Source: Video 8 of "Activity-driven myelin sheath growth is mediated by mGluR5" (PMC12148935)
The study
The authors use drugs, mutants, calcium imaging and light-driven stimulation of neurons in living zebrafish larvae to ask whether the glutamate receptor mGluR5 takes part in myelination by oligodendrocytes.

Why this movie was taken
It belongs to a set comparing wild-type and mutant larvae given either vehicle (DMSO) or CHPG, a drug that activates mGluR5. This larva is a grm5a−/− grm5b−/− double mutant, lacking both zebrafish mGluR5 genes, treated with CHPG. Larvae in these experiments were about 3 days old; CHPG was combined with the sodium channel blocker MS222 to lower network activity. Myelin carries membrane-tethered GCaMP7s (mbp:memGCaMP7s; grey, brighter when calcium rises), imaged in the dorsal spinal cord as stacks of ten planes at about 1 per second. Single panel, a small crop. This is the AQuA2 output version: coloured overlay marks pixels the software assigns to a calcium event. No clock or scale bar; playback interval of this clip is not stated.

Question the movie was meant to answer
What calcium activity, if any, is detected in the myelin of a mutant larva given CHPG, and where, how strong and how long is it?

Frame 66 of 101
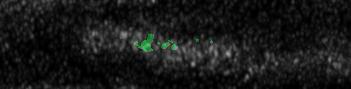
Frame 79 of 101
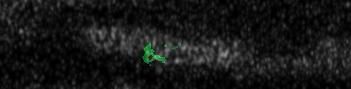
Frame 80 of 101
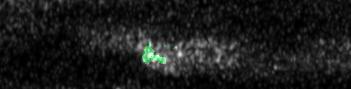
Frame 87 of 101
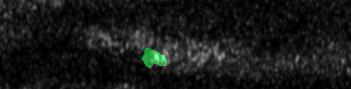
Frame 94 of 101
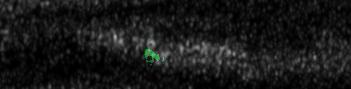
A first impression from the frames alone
A fast calcium transient without mGluR5, mostly missed by the event detection. Seen: memGCaMP7s more than doubles along the strip between frames 79 and 80, roughly threefold near the core. It decays within a few frames and is mostly gone within about ten. The strip stayed near rest during the slow rise. The mark covers only the core and arm, and joins them to a patch left over from the slow event. Inference: this is a second event of a different kind, probably in a neighbouring sheath. If such fast events are missed or merged with slow ones, event counts, sizes and durations compared between genotypes and drugs could be biased.

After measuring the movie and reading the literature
Sudden myelin calcium flash folded into slow event
In one fish lacking the glutamate receptor mGluR5, the lower edge of a myelin band brightened within a single image stack and faded over several seconds, and the software's marking and the published trace appear to carry it as the tail of a slower calcium rise beside it.

The decisive tests could not be run: no calcium-insensitive marker, separate planes or AQuA2 event table were available. This is one event in one fish.

Two signals appear in this mGluR5-null, CHPG-treated larva. The first is the slow rise marked green. The second is a flash at frame 80, strongest on the lower edge of the band.

The flash is real. In the raw version of the same recording the strip jumps from 29.2 +/- 2.4 to 74.5 in one stack and decays with a constant near four frames. A mask chosen on later frames gives 2.6-fold. At its left end it is threefold, farther right only 1.5-2-fold. Movement is unlikely: no rigid shift of the earlier image accounts for it, and frame 80 exceeds twice the brightest static pixel. An axial shift bringing in unseen membrane cannot be fully excluded.

The core lies 10-20 pixels below the slow event, and its lower part was quiet during the slow rise. That suggests a neighbouring sheath. Against it, the upper far strand also jumped in frame 80 (z 5.3), so a second phase in the same sheath stays open.

The mark covers a quarter to a third of the flash at its peak, in the slow event's hue. It begins growing ten frames before the raw signal changes and is largest eight frames after the peak, so it looks like a smeared record of the flash more than a remnant of the slow event.

The paper plots this. Fig. 4f's mutant CHPG trace has a late bump at frame 80's position, by eye. Averaging the raw movie over the marked footprint gives the bump (z 13.1); removing the fast pixels abolishes it (z 1.0). So the trace should include them. Fig. 4b' stops earlier, and passages read do not mention a second event. Extended Data Figs 6-8 do not address it.

Repeats: none of three other animals' clips has a comparable flash, although the same detector finds the flash injected into all three at full and half size, missing it at quarter size. Mutant DMSO has a smaller step on a slow rise.

Mutant myelin transients are already reported, and AQuA2's super-events and their splitting are described. What is left is narrow: one representative mutant trace contains a second, separable fast event. Its local dF/F of 1.2-1.5 is near or above the wild-type CHPG mean of 1.21, but is display-derived and not calibrated to AQuA2. Averaged over the footprint it stays just below the slow level (40.2 against 41.6), so it could go unnoticed in amplitude. Its cause, and any bias between groups, are untested.

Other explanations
1) Focus change or movement, about 7%. For: projections only, no reference channel, a one-frame 1.1 px shift at frame 81. Against: rigid shifts fail, frame 80 is over twice as bright as any static smoothed pixel, other myelin flat, decay over about 4 frames. An axial shift bringing in unseen bright membrane is not fully excluded. 2) Second phase within the same sheath, about 40%. For: footprints touch and overlap; the upper far strand jumps too. Against: at x 155-185, y 30-42 there is no rise at frame 80 (34.6 to 27.1), separate y maxima and left end. 3) Noise, <1%. 4) Two events coloured alike by chance, about 10%. Against: the Fig. 4f bump needs fast-area pixels, though its averaging region is not stated in passages read. 5) Illumination or display artefact, <2%: background and right strand flat at frame 80.

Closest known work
PMC12148935 (source, opened): nearest. Same event, inside the Fig. 4f trace; mutants retain calcium events. Differs: presented as one transient. PMC13060981, AQuA2-Cloud (opened at passages): super-events that are split at a chosen source-detection sensitivity; same tool family, mouse tissue, not myelin. PMC10767123 (opened at passages): cites local calcium transients in individual zebrafish nascent sheaths; nothing on merging in the passages read. PMC6771819 (abstract only): AMPA-receptor and voltage-gated calcium rises in oligodendrocytes, a possible mGluR5-independent source. Primary zebrafish myelin calcium papers did not appear in my searches. Left as new: only that this representative mutant trace contains a second, separable fast event.

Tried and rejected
RGB mean of the colour-table movie understates the jump (58 to 100) and matched frames poorly; replaced by the inverted table. Movement: neighbour registration and rigid-shift fits do not explain it. 'Left-over patch' reading: not favoured, on timing. Left-to-right spread within the flash: x 145-190 peaks at frame 80, x 190-205 at 81, too little to claim. 'Confined to the lower edge': weakened by the upper-strand jump. Literature on sodium-channel-independent fast myelin events: nothing relevant found.

